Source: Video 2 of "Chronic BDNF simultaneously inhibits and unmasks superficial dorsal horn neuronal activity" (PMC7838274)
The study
The authors keep slices of embryonic rat spinal cord in long-term, serum-free organotypic culture, treat some for 5–6 days with brain-derived neurotrophic factor (BDNF, usually 200 ng/ml), and measure intracellular calcium in neurons of the superficial dorsal horn. Untreated slices of the same age are the controls.

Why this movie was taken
It is a representative recording from one of a pair, naïve and BDNF-treated. The slice was loaded for 1 h with the calcium dye Fluo-4-AM (green, brighter when calcium rises). Single panel, one fixed confocal plane, 512 x 512 pixels, 100 frames; full frames were generally scanned at 0.8–1.08 s each, but no clock is printed. Neuronal cell bodies were picked by shape and size. Scale bar 20 µm.

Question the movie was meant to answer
How does calcium in individual dorsal horn neurons behave over time without acute stimulation, and how do the cells compare with one another?

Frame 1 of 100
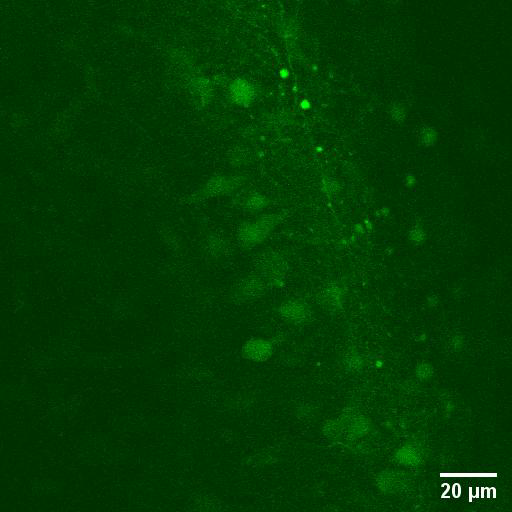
Neurons of the superficial dorsal horn are kept alive here within their local network. This region of the spinal cord is built mostly of small excitatory (glutamate) and inhibitory (GABA/glycine) interneurons, and it processes incoming pain and temperature signals. When such a neuron fires, calcium enters through voltage-gated channels and NMDA receptors, stores in the endoplasmic reticulum can add more, and pumps and exchangers then clear it over seconds. Fluo-4 therefore reports spiking indirectly, and at about one frame per second it merges bursts into single rises. In other work on this kind of culture, several days of BDNF raise excitatory drive to most lamina II neuron types but lower it to tonic-firing cells, many of them inhibitory, much as nerve injury does [PMC2918544]. The recording asks how often, and how synchronously, neurons raise calcium without a stimulus.

Round, oval and tapering cell bodies about 8–15 µm across, some with a stump of dendrite, hold weak to moderate Fluo-4 signal. Their differences could reflect resting calcium, dye uptake or depth, and one frame cannot say whether the network is at rest or still recovering from earlier firing. Thin beaded processes run between them, probably axons or dendrites with varicosities. The brightest spots, only 2–4 µm wide, are too small for somata; they may be calcium-rich swellings, trapped dye or fragments of damaged cells.

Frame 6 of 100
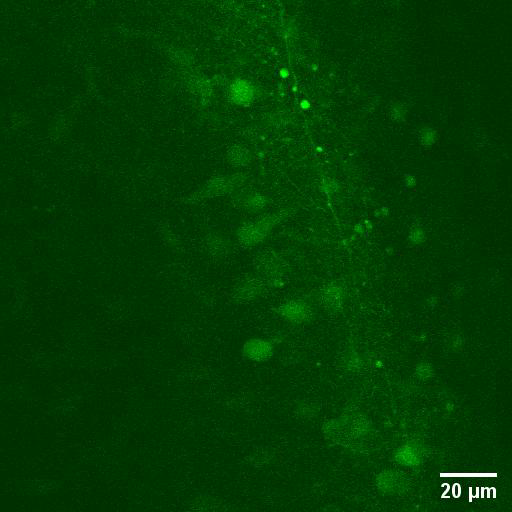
Many dorsal horn neurons have just raised calcium together without a stimulus, probably because a burst of shared synaptic drive made them fire. After fading over the first four frames, the tapering neuron with its thick dendrite, the oval somata below it and the pair near the lower edge all brighten within one frame (frame 5), as does the surrounding neuropil, as expected if axons and dendrites took part. By frame 6 the tapering neuron has lost about half of its rise, so it clears calcium over roughly a second or two, while the oval somata and the upper soma of the lower pair stay more strongly raised.

The upper round soma brightens only in frame 6. The rise in frame 5 begins along a level line just below it, so the top-down scan had already passed this cell when the event began, and its lag is no evidence of late recruitment. It was also falling from a higher level at the start, as were other somata, so frame 1 was probably the tail of an earlier burst rather than rest.

The small bright spots and several small round bodies at the outer margin barely change, which favours trapped dye or inactive cells.

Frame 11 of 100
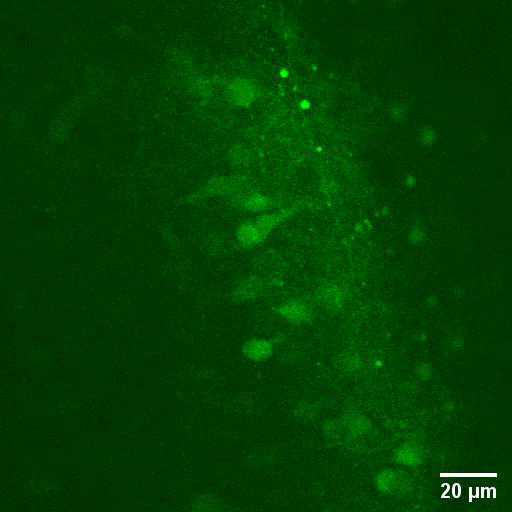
The dorsal horn network fires together again after about five frames of recovery, so the first shared rise was not a one-off. From frame 6 to frame 10 the neurons clear calcium, probably through membrane pumps, Na⁺/Ca²⁺ exchange and reuptake into stores. The upper round soma falls most in the first one or two frames, and the oval somata fade more gradually. The lower oval soma stays relatively bright even at frame 10, so it has slower clearance, higher resting calcium or more dye.

At frame 11 the tapering neuron and its dendrite, the oval somata, the lower pair and the neuropil all brighten within one frame. The roughly six-frame gap (about 5–6.5 s) hints at recurrent bursts, probably excitation spreading through the network and then a refractory pause, but two onsets do not establish a rhythm.

A thin process leading to the row of beads becomes hard to see as the neuropil brightens around it, but it does not itself lose signal, so it is probably a quiet process masked by active neighbours. The nearly unchanged outer bodies also argue against tissue movement explaining the event.

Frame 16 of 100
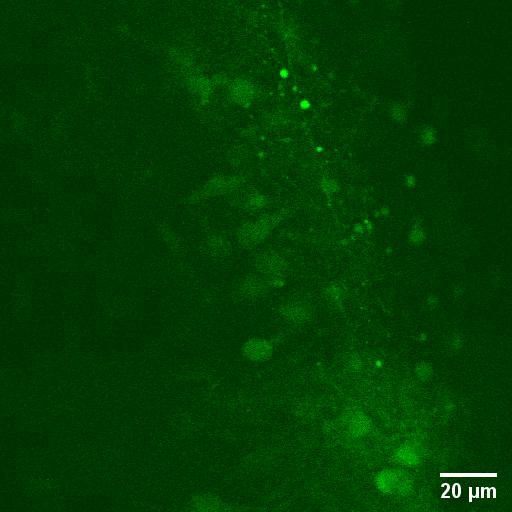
The dorsal horn network clears the second burst and then fires again, with the new rise visible so far only in its lower part. The tapering neuron loses most of its signal by frames 12–13, the lower oval soma declines more slowly, and the upper round soma again peaks one frame late, at frame 12, before fading.

At frame 16 the lower pair, the soma beside them, a dim soma at the bottom edge and the local neuropil brighten, while the tapering neuron and lower oval soma stay low. This could be a local burst that starts in, or stays within, the lower cluster. More likely, a network-wide burst began after the top-down scan had passed the upper cells, because the rise spans separate cells below roughly one level; the next frame should decide.

If it is shared, three onsets about five to six frames apart (roughly 4–6 s) strengthen the case for a recurrent rhythm, probably recurrent excitation paced by slow recovery of synapses or excitability.

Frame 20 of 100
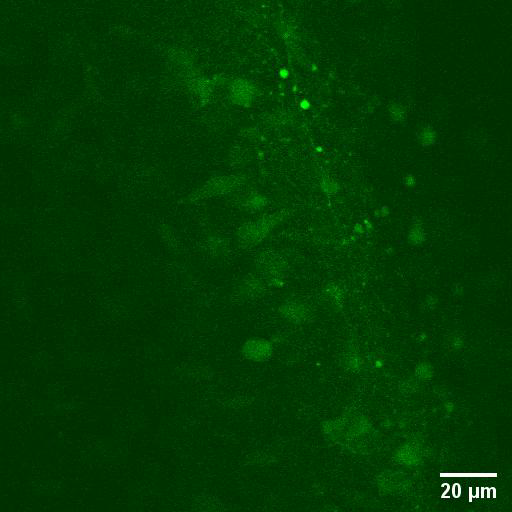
The third burst was shared by the whole network. The upper round soma, the tapering neuron and the oval somata rise at frame 17, just after the lower cluster did. This supports the scan-timing explanation over a burst confined to the lower cells, although activity spreading upward in under a second would look the same.

From frame 17 to 20 the neurons clear this calcium at different speeds, and no new burst appears. The neuropil around the lower cluster and the lower soma of the pair lose most of their signal within a frame, while the upper soma of that pair stays bright at frame 17 and fades gradually. The fast neuropil decay fits thin processes, whose large membrane area relative to volume speeds extrusion. The paired somata probably differ in spike number, buffering or pump capacity.

The spindle-shaped cell above the tapering neuron rises only a little, and the dim cell beside the upper round soma and the outer bodies barely change, so loaded cells differ widely in how strongly they join these bursts.

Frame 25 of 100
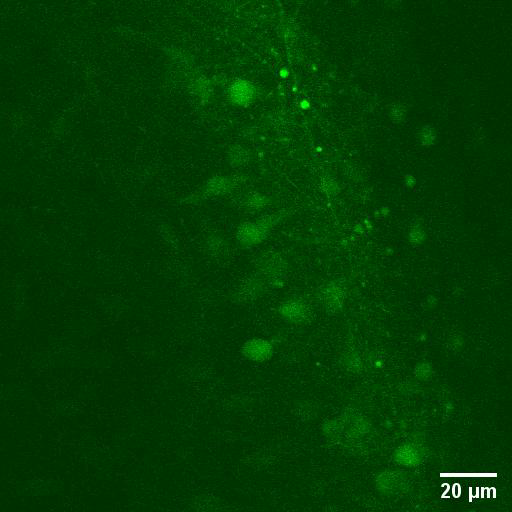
The dorsal horn network rests for about three frames and then fires a fourth shared burst. Only the soma at the lower edge and the lower soma of the pair have begun to rise by frame 23. The upper round soma, tapering neuron, oval somata, the rest of the lower cluster and neuropil follow in frame 24, and a faint soma above the tapering neuron becomes visible. The burst probably began as the scan reached the bottom of the slice. Because the first cells caught differ between bursts, scan timing explains the order better than a fixed upward spread.

This pause is longer than the last, roughly 6–8 s between onsets, so the rhythm is loose. That fits recurrent excitation that reignites by chance once synapses or excitability recover.

By frame 25 the neuropil has lost most of its rise, and the tapering neuron's dendrite is dimmer than its soma. This again fits faster clearance from thin processes, while the upper round and lower oval somata stay raised. The dim cell beside the upper round soma barely responds, so even neighbours differ in recruitment or detectable calcium entry.

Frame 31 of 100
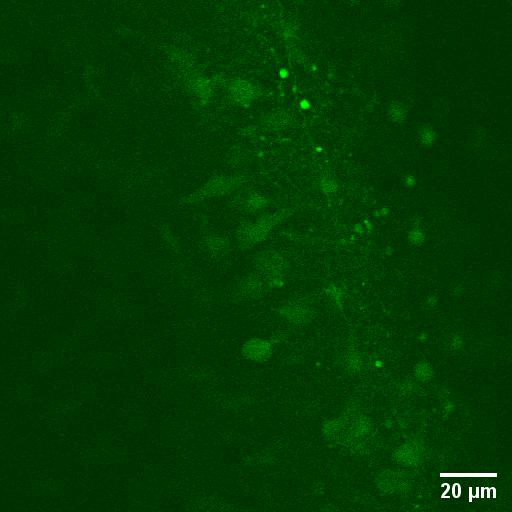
The dorsal horn network stays silent between bursts while its neurons clear calcium from the fourth event. By frame 31, seven frames (about 6–7.5 s) have passed since most cells rose, already matching the longest earlier gap, so the next burst is not tightly timed.

Most of the fall occurs by about frame 27, then it flattens. The upper round soma drops to nearly the level of its poorly responding neighbour, so its earlier brightness was mostly activity-related calcium rather than extra dye. The tapering neuron's soma dims to match its dendrite, supporting the idea that thick somata, perhaps including the nucleus, hold calcium longer than processes. The faint soma above it nearly disappears. The lower oval soma remains among the brightest, which at this late stage favours higher resting calcium or dye load over slow clearance alone.

The spindle-shaped cell above the tapering neuron also sinks back to its resting level, so it took part in the fourth burst more clearly than in the third. The outer bodies and small spots stay steady, which argues against bleaching or focal drift.

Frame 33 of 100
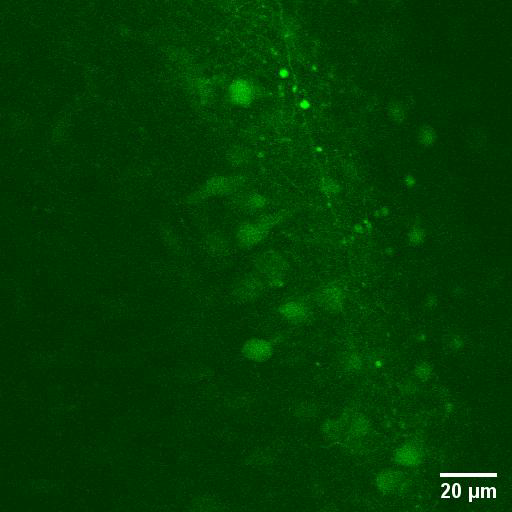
The dorsal horn network fires a fifth shared burst at frame 32. The upper round soma, tapering neuron and its dendrite, oval somata, lower pair and neuropil all rise together. For most cells the gaps between onsets now run about six, six, seven and eight frames, hinting at slower recovery of synapses or excitability, though five bursts are too few to prove a trend.

By frame 33 the tapering neuron and neuropil are already clearing calcium, while the upper round soma climbs slightly further. The scan crossed this soma only about a tenth of a second after the burst began, so at frame 32 its calcium was probably still loading, and its late peak need not mean late or longer firing.

The dim neighbour of the upper round soma and a small soma beside the beaded process stand out less during the burst, but neither loses signal: bright active neuropil surrounds cells that barely respond, so inhibition cannot be inferred. A spiky profile above the oval pair becomes rounded, probably because a round soma at the same place raises calcium and fills in its outline.

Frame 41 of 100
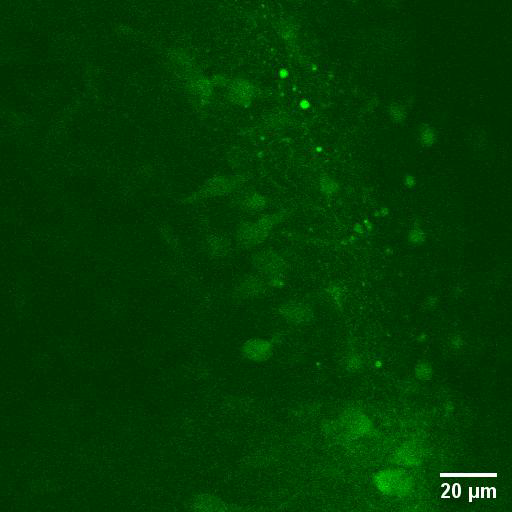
The dorsal horn network clears its fifth burst, rests, and by frame 41 has begun a sixth, visible so far only in its lower part. The upper round soma loses most of its rise by frame 36 and the oval soma above the lower one by about 37, after which levels barely change through frame 40. Calcium is thus back near baseline several seconds before the next burst, so slow clearance probably does not set the pause; recovery of synapses or excitability remains likelier.

At frame 41 the lower pair, adjacent cluster, bottom-edge soma and neuropil brighten below a nearly level boundary, as at frame 16, so a shared burst probably began mid-scan. This gap, nearly ten frames (about 8–10.5 s), continues the lengthening.

Within the pair, the lower soma now outshines its slower-clearing partner, reversing frame 33. It probably both loads and clears calcium faster.

Between bursts the upper round soma's dim neighbour and the spiky profile become distinct again as calcium falls in the neuropil and in the round soma at the spiky profile. That fits quiet structures unmasked by fading activity, without any need for tissue movement.

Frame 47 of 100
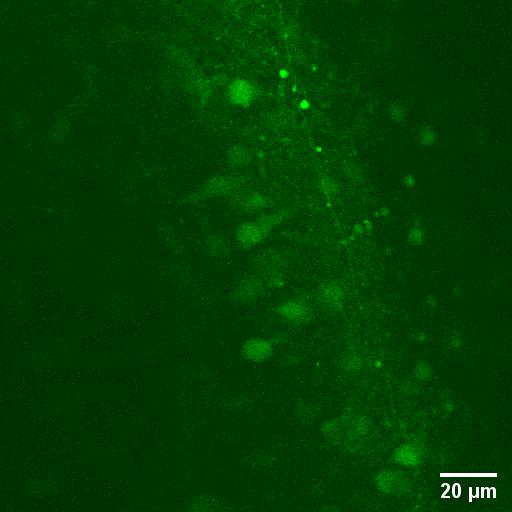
The dorsal horn network completes its sixth shared burst, then fires a seventh after an unusually short rest. The upper round soma, tapering neuron and oval somata rise at frame 42, confirming that the lower cluster's rise at frame 41 belonged to a network-wide event; after the longest rest so far, the upper round soma reaches its highest level yet. They clear calcium through frame 45. At frame 46 the middle-to-lower neuropil, oval somata and lower pair brighten, and the upper round soma and the faint cell above the tapering neuron follow at frame 47, again consistent with a burst beginning mid-scan.

The roughly five-frame gap (about 4–5.5 s) breaks the lengthening I suggested, so progressive slowing of recovery now looks unlikely. Chance reignition of recurrent excitation after a brief refractory period fits better. Allowing for when the scan caught each cell, the upper round soma, the oval soma above the lower one and the lower paired soma rise only about 60–70% as much as in the sixth burst. A network with only partly recovered synapses or excitability would behave this way.

The lower soma of the pair again falls within a frame while its partner stays bright, strengthening the case for cell-specific calcium handling or firing.

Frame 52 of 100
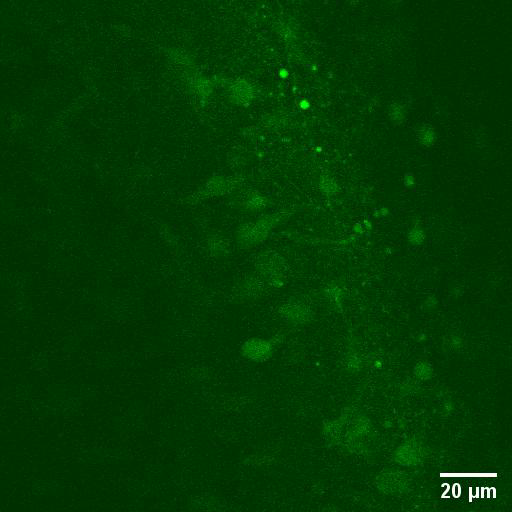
The dorsal horn network spends this interval recovering from the seventh burst, with no new shared rise by frame 52. The pause, about six frames since onset, already exceeds the previous gap, which fits loosely timed reignition of recurrent excitation.

The neurons again clear calcium at their own speeds. The upper round soma and the oval soma above the lower one lose most of their rise by frames 49–50, then level off. The tapering neuron's soma dims to match its dendrite by about frame 50, and both lower paired somata fade. The lower oval soma stays among the brightest, again favouring higher resting calcium or dye load.

As the network quiets, the long beaded process fades, as expected of an axon that fired in the burst and is now clearing calcium. A different process, running toward the row of beads, and the spiky profile become clearer. These hold steady signal themselves and probably emerge because the active neuropil and somata around them dim.

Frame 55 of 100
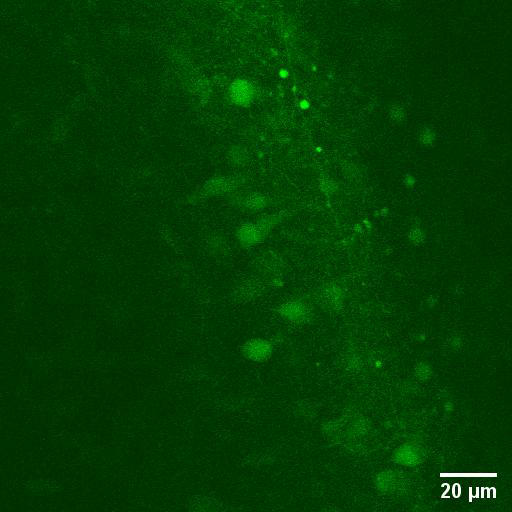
The dorsal horn network ends its rest with an eighth shared burst, probably another reignition of recurrent excitation. Its neurons remain quiet through frame 53. At frame 54 the oval somata, the lower pair and the middle-to-lower neuropil rise together, with the tapering neuron partly raised, and the upper round soma and upper neuropil follow at frame 55, again as expected if the burst began mid-scan. The gap of about eight frames (roughly 6.5–8.5 s) after the previous five-frame gap further supports a loose rhythm over steadily slowing recovery.

By frame 55 the lower neuropil has lost most of its rise while the oval somata stay bright, and the tapering neuron's soma outshines its dendrite, again fitting faster clearance from thin processes. The lower paired soma is already fading, but its partner holds its calcium.

The spindle-shaped cell above the tapering neuron raises calcium by frame 55, so it is a modest participant. The process toward the row of beads is swamped as the neuropil around it lights up. It keeps its own signal, so it probably belongs to a cell that does not fire in these bursts.

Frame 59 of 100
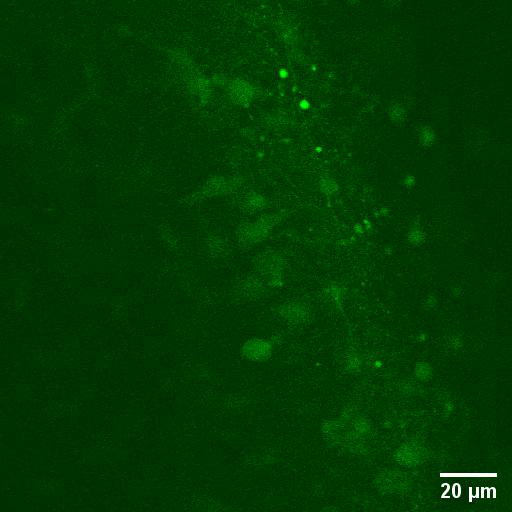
The dorsal horn network is quiet after its eighth burst, with no new shared rise by frame 59 while its neurons clear the calcium. The upper round soma loses most of its rise by frame 57 and then nearly levels off. The tapering neuron's soma dims to match its dendrite by about frame 58, and the faint soma above it disappears. In the lower pair, the lower soma is again nearly spent by frame 57 while its partner declines through frame 59. That repeated difference supports a stable, cell-specific trait, such as pump capacity, buffering or spike number.

As most somata dim, the spindle-shaped cell above the tapering neuron also returns to rest, in step with them, so its signal follows neuronal activity and gives no sign of a delayed glial rise. The dim cell and process beside the upper round soma, and the spiky profile, stand out again although their own signal hardly changes. These quiet structures are probably just unmasked as the surrounding neuropil clears. The faint soma's disappearance matches the decay of its neighbours and is best read as calcium clearance.

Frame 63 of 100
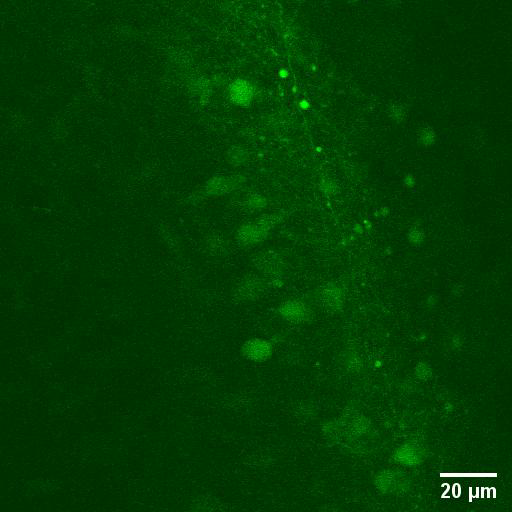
The dorsal horn network rests through frame 61, then fires a ninth shared burst at frame 62, about eight frames (6.5–8.5 s) after the eighth. That interval again fits loosely timed reignition of recurrent excitation.

At frame 62 the tapering neuron's calcium rises well out along its dendrite, which suggests that synaptic drive or back-propagating spikes open dendritic channels. By frame 63 the dendrite and neuropil have largely cleared while its soma stays raised. The upper round soma is partly raised at frame 62 and climbs further at 63, as in the fifth burst; in both the scan crossed it about a tenth of a second after onset, so it was probably caught while still loading calcium. The lower paired soma again clears faster than its partner.

The long thin process that passes through or beside several steady bright spots brightens with the burst and is sharp at frame 63. It is probably an axon that fires with the network, and some of the spots may be its swellings rather than isolated debris. The spindle-shaped cell above the tapering neuron rises too, and the spiky profile again rounds up where a round soma raises calcium.

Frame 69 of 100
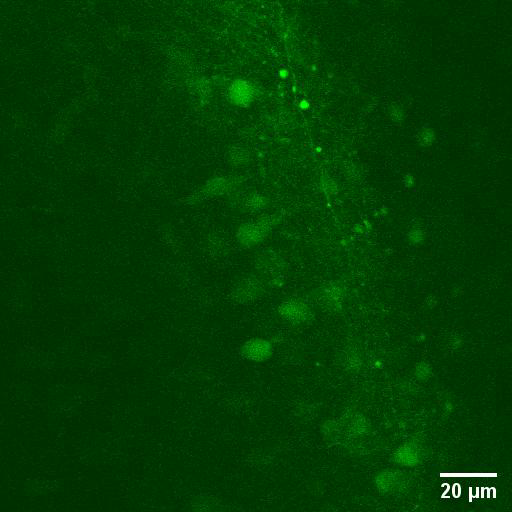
The dorsal horn network clears its ninth burst and then fires a tenth about six frames (5–6.5 s) after the ninth began, shorter than the previous two gaps and in line with loosely timed reignition of recurrent excitation. The upper round soma falls toward its poorly responding neighbour's level by frames 66–67, and the oval somata and lower pair are near baseline by frame 67, so calcium again recovers before the network refires.

At frame 68 the lower neuropil, lower pair and one soma of the adjacent cluster brighten, while the upper round soma stays low until frame 69. The oval soma above the lower one, near the boundary, is only partly raised at 68 and brighter at 69, which is what a mid-scan onset would give. The process toward the row of beads, lying above that boundary, holds nearly steady at 68 and 69 while the neuropil around it brightens, so it shows no sign of joining the burst.

By 69 the neuropil and cluster soma have largely cleared, so some somata recover nearly as fast as thin processes.

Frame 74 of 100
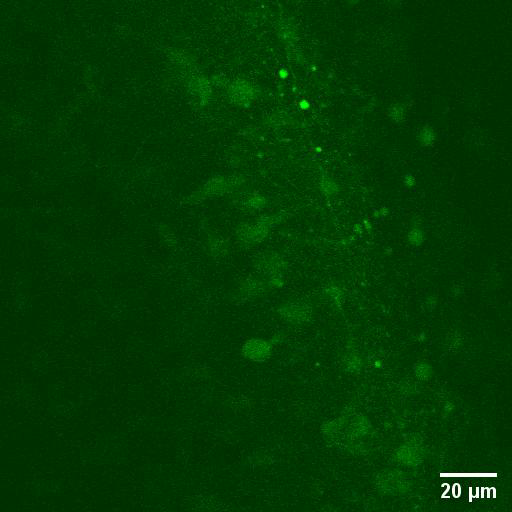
The dorsal horn network recovers from its tenth burst and stays quiet through frame 74. Six frames (about 5–6.5 s) after onset, this rest already matches the previous gap, in keeping with loosely timed reignition of recurrent excitation.

The neurons lose calcium fastest at first, probably because extrusion and reuptake slow as calcium nears rest. The upper round soma and the oval soma above the lower one lose most of their rise by frame 71 and change little after frame 72. The lower paired soma again fades ahead of its partner, which declines through frame 74, so their difference in handling or firing persists. The lower oval soma also dims but remains among the brightest, fitting a burst response on top of high resting calcium or dye load.

The thin process beside the bright spots fades, and its small varicosity nearly vanishes, while the largest spots stay steady. Calcium clearance in an axon that took part in the burst explains this best. The upper round soma's dim neighbour and the process toward the beads look clearer meanwhile, but their own signal is steady, so they are probably unmasked by the fading neuropil.

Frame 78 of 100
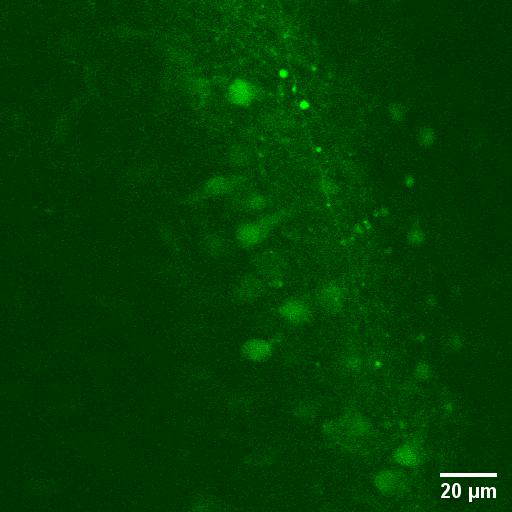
The dorsal horn network completes its rest and fires an eleventh shared burst, about nine frames (7–9.5 s) after the tenth began. This is close to the longest earlier gap, of nearly ten frames, and follows one of only six to seven, again favouring chance reignition of recurrent excitation over a fixed clock.

The neurons stay near baseline through frame 76. At frame 77 the oval somata, lower pair, adjacent cluster and nearby neuropil rise. The tapering neuron is partly raised, and by frame 78 its soma stands out from its dendrite. The upper round soma and upper neuropil rise only at frame 78, as expected from a mid-scan onset. After this longer rest the upper round soma, the lower paired soma and the spindle-shaped cell rise more than in the tenth burst, which fits synapses or excitability that keep recovering through the pause.

By frame 78 the lower neuropil, the cluster soma and a dim soma above the oval pair have lost most of their rise, and the lower paired soma again fades before its partner. These cells therefore span a range of clearance speeds or spike numbers, beyond a simple soma–process difference.

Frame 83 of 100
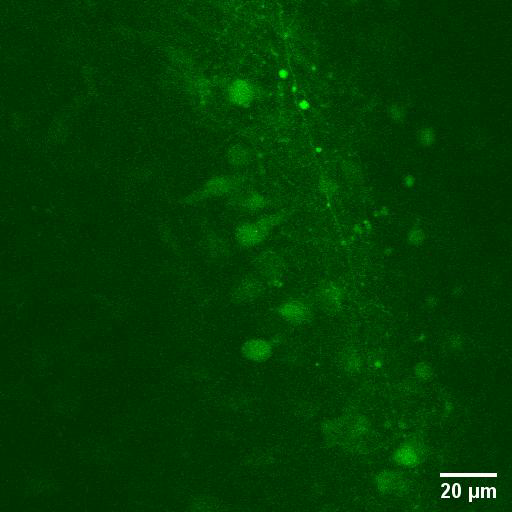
The dorsal horn network clears its eleventh burst by about frames 80–81 and then refires after only five frames (about 4–5.5 s), matching its shortest gap so far. At frame 82 the oval somata, lower pair and surrounding neuropil rise. The upper round soma and tapering neuron brighten clearly only at frame 83, as expected from a mid-scan onset. As with the seventh burst, a five-frame gap follows a long one, and allowing for scan timing the upper round soma and lower paired soma again rise less than last time. This probably reflects incomplete recovery of synapses or excitability. The upper soma of the pair does not follow this rule and is at least as bright as before, partly because it keeps calcium left over from the eleventh burst.

By frame 83 the neuropil and lower paired soma have mostly cleared while that soma's partner stays bright. A thin process near the lower cluster is distinct only at frame 82 within this interval, as at the starts of the seventh, eighth and eleventh bursts, so it is probably an axon or dendrite that fires with the network and clears within a frame.

The process toward the beads keeps nearly its resting signal through the burst. The somata rise while this neighbour stays steady, so the shared rises are unlikely to be focal artefact.

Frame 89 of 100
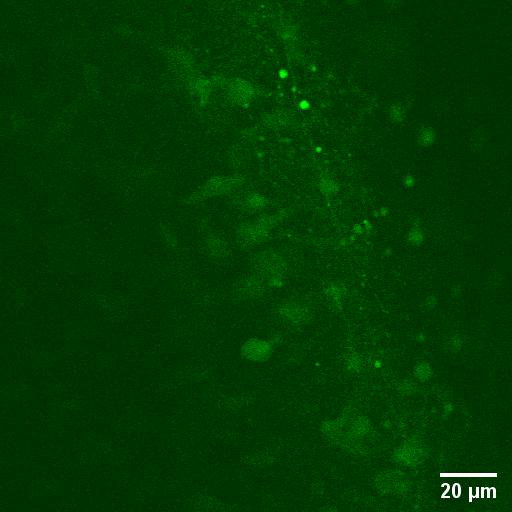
The dorsal horn network clears its twelfth burst and stays quiet through frame 89. At seven frames (about 5.5–7.5 s) since onset, this rest already outlasts the previous five-frame gap, as expected if recurrent excitation reignites at irregular times.

The upper round soma and the oval soma above the lower one lose most of their rise by about frame 86, then change little. The slower soma of the lower pair still fades gradually, and the lower oval soma again stays among the brightest at rest. Calcium is thus near baseline for several frames without a new burst, so clearance alone is unlikely to set the pause; synaptic depression or an after-hyperpolarization are plausible brakes.

The long beaded process fades as it clears its burst calcium, while the process toward the beads becomes easier to see by frames 87–89 against dimmer neuropil. Two neighbouring processes behaving so differently suggests that one belongs to the bursting network and the other, at least detectably, does not.

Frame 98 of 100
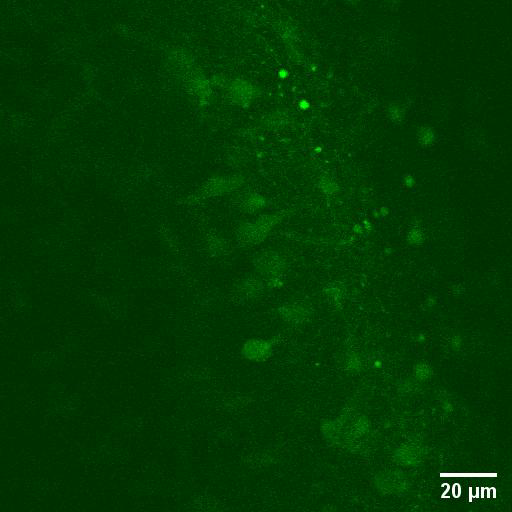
The dorsal horn network has fallen into its longest silence so far, with no shared burst by frame 98. Sixteen frames (about 13–17 s) have passed since the twelfth onset, against at most nearly ten before. Synapses and excitability had recovered enough to refire after five frames on earlier occasions, so a refractory brake alone probably does not explain this pause. The trigger may simply have failed to ignite by chance, or excitability may have dropped, for example from light stress; one long gap cannot tell these apart.

The upper round soma, tapering neuron and oval somata stay nearly level, the slow soma of the lower pair finishes its decline by about frame 91, and none clearly rises alone, so their detectable calcium entry seems to depend mainly on shared drive. The lower oval soma remains among the brightest somata long after clearance should have finished, strongly favouring high resting calcium or dye load.

The long beaded process sinks to its lowest level during the silence, as expected if its signal came from bursts. The process toward the beads stays steadily visible against the quiet neuropil.

